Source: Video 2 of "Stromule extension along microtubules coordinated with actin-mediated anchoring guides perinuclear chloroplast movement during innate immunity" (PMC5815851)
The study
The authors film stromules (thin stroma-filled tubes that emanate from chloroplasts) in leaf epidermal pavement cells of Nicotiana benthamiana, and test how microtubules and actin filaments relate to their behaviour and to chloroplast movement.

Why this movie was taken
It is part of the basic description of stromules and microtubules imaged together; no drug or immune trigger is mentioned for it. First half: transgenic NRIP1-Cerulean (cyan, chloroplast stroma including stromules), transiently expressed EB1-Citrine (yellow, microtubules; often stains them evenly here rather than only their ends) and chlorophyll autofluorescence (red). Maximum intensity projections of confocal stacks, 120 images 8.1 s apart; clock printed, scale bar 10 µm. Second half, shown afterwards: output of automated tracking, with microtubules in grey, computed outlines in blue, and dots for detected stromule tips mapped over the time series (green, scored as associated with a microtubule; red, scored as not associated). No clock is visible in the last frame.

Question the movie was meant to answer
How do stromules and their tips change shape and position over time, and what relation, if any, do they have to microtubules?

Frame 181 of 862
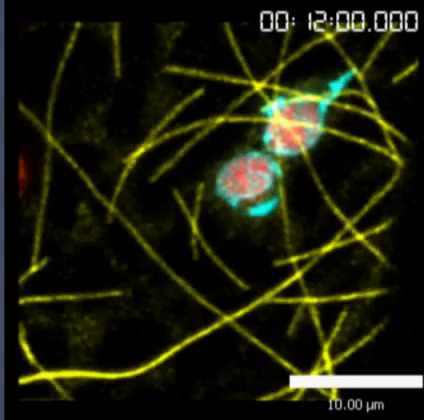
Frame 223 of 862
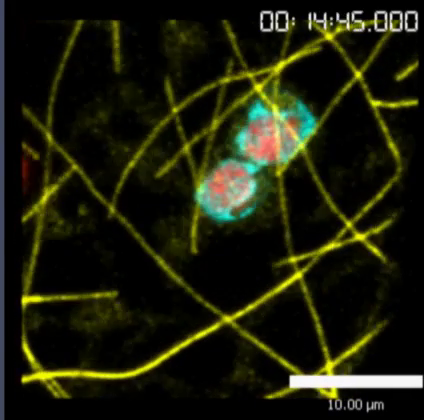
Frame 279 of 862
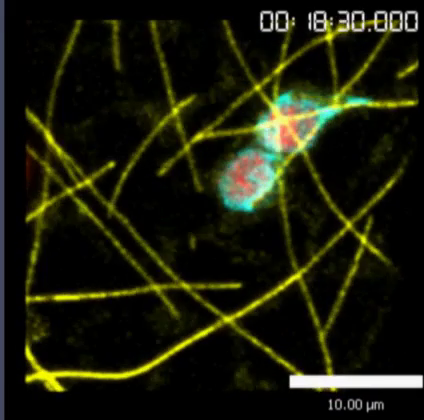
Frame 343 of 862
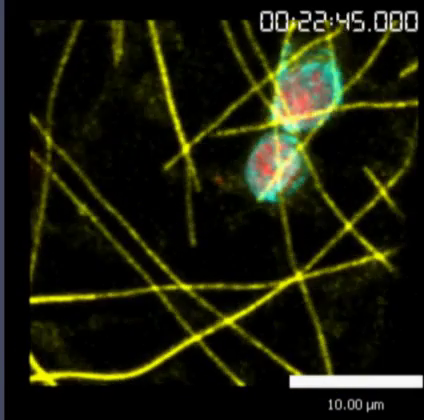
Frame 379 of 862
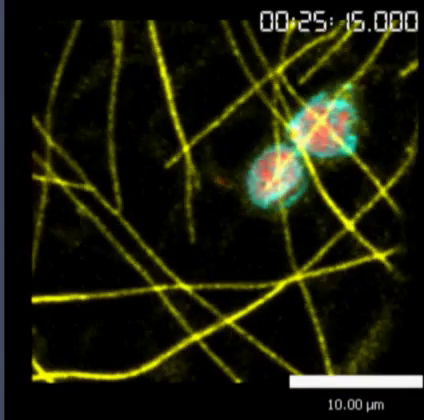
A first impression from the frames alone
Stromule extends opposite to the growth direction of its newly arrived microtubule. Seen: a filament reaches the stromal shoulder by about 16:15 and extends across the body by 17:45. A new stromule then runs outward along the older part of that filament by 18:30. Inference: if the advancing end is the plus end, the stromule moves toward the minus end and cannot be riding the growing tip. A later corner points the same way relative to growth. Established: land plants lack conventional cytoplasmic dynein but have many kinesin-14 family members, some of which are minus-end directed. EB1 coats the lattice here, so polarity comes only from filament growth, and actin could supply the force.

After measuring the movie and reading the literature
Chloroplast tubes can travel against microtubule growth
In 5 of 8 movements where a filament's growth could be read, a thin tube from a chloroplast moved along a microtubule against its direction of growth, but 3 of 8 went with growth, so tubes are not simply carried by growing tips and no fixed direction is shown.

What cannot be claimed comes first. These files hold no test of motor, actin or polarity markers, and a preference for one direction is not established. In 8 movements whose filament could be seen growing, 5 went against growth and 3 went with it; one more could not be assigned. They come from one main chloroplast and one chloroplast in Video 11.

The reported event is real. A filament enters from the right, grows across the right chloroplast's shoulder and leaves on the far side. A stromule then runs outward along the part already laid down. The filament tip moves about 15 px per image inward and stroma about 10 px per image outward, over about 4.7 um, before retracting. Drift is at most half a pixel, the track was empty beforehand and no second front appears. Stroma did not ride the growing tip. Calling this the minus-end direction is an inference from growth.

The 'later corner' also holds: a second filament grows down and stroma climbs it. A third arriving filament carries a one-image extension against growth, and on a top filament stroma slides about 6.7 um against growth.

Contrary evidence is of equal standing. The sheet on the top filament splits and its second lobe goes with growth for about 1.8 um, and an added filament there is not excluded because brightness rises. A short outward-growing filament carries stroma with growth. The lower stromule, plotted in Figure 1C, follows the newer of two opposed filaments. In Video 11 stroma extends left against growth by 51 px, but the right tip also advances 9.5 px with growth.

Geometry explains much. A filament arriving from outside has its older part outside, so outward extension is automatically against growth. That accounts for three of the supporting events and the outward-growing exception. On the two filaments where both directions were open, movements split 2 and 2, with the larger against growth each time.

Two-way pulling along the filament side is therefore the best reading. A rice kinesin-14 walks to minus ends at a compatible speed, and KIS1 is reported as needed for immune stromules, but neither is tested here. Actin in Video 11 was only partly disrupted.

The source paper reports movement both ways and wanted EB1 for direction, but has no match for kinesin, plus end or minus end. Its Figure 8-figure supplement 2 shows the opposed stromules without polarity. Decisive next step: blind scoring of crossing filaments with sparse EB1 comets, with and without KIS1.

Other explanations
1. Geometry: a filament arriving from outside has its older part outside, so any outward extension is automatically 'against growth'. For: it accounts for H, V, D and also M2, which grew outward and carried stroma with growth (4 of 4). Against: it does not account for T-left or Video 11-left. Likelihood as main cause of the apparent bias: 0.5.
2. Unbiased movement both ways. For: T and Video 11 each go both ways; the paper reports bidirectional extension. Against: the larger movement was against growth in 2 of 2, too few to judge. 0.5, overlaps with 1.
3. Hidden antiparallel filament. For: visible in L; brightness rise on T. Against in H: no step, and Video 11-left shows no clear step before stroma arrives. 0.1-0.15 for H, about 0.3 for T.
4. Neighbouring filament as the track: H's first part lies at a crossing with a diagonal filament that also grew inward, so the sign is unchanged; by 279-283 stroma lies on H alone. 0.1.
5. Actin or ER pulling: not imaged here. Video 11 has only partial actin disruption and an actin fragment anchors one body, so actin is weakened as a rival, not removed. 0.2.
6. Growing-tip riding: excluded for the five against-growth movements; possible for T-right, M2 and L.
7. Drift or repeated frames: excluded.

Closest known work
Nearest, opened in passages: PMC5815851, the source. Same: this movie, movement along MTs, both directions, opposing stromules in Video 11. New here: the direction of 8 movements is set against the visible growth of their own filament.
PMC5852081 (opened in passages): rice KCH kinesin-14 OsKCH2 walks to minus ends in vitro; no stromules.
PMC12608775 (review, opened in passages): cites Meier et al. 2023, CH-domain kinesin KIS1 needed for stromules in immunity; no direction in the passages returned. Meier et al. was not found by the searches and not opened, so it may already discuss minus-end transport; KIS1 as a KCH/kinesin-14 is from memory.
Searches 28-30 and 36 gave no paper scoring stromule direction against polarity.

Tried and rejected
A strict minus-end rule: rejected by T-right, M2 and Video 11-right (3 of 8). L as support: withdrawn after a second front growing the other way was seen. My first reading that the Video 11 right tip only held its place: corrected, it advances 9.5 px with growth. Hidden filament: rejected for H, left open for T; the kymograph method does find such a front in L. Tip-riding in H, V, T-left: rejected. Drift: rejected. Early stromules, the steep right-hand filament and other Video 11 stromules were left unscored because polarity was unclear or not traced.

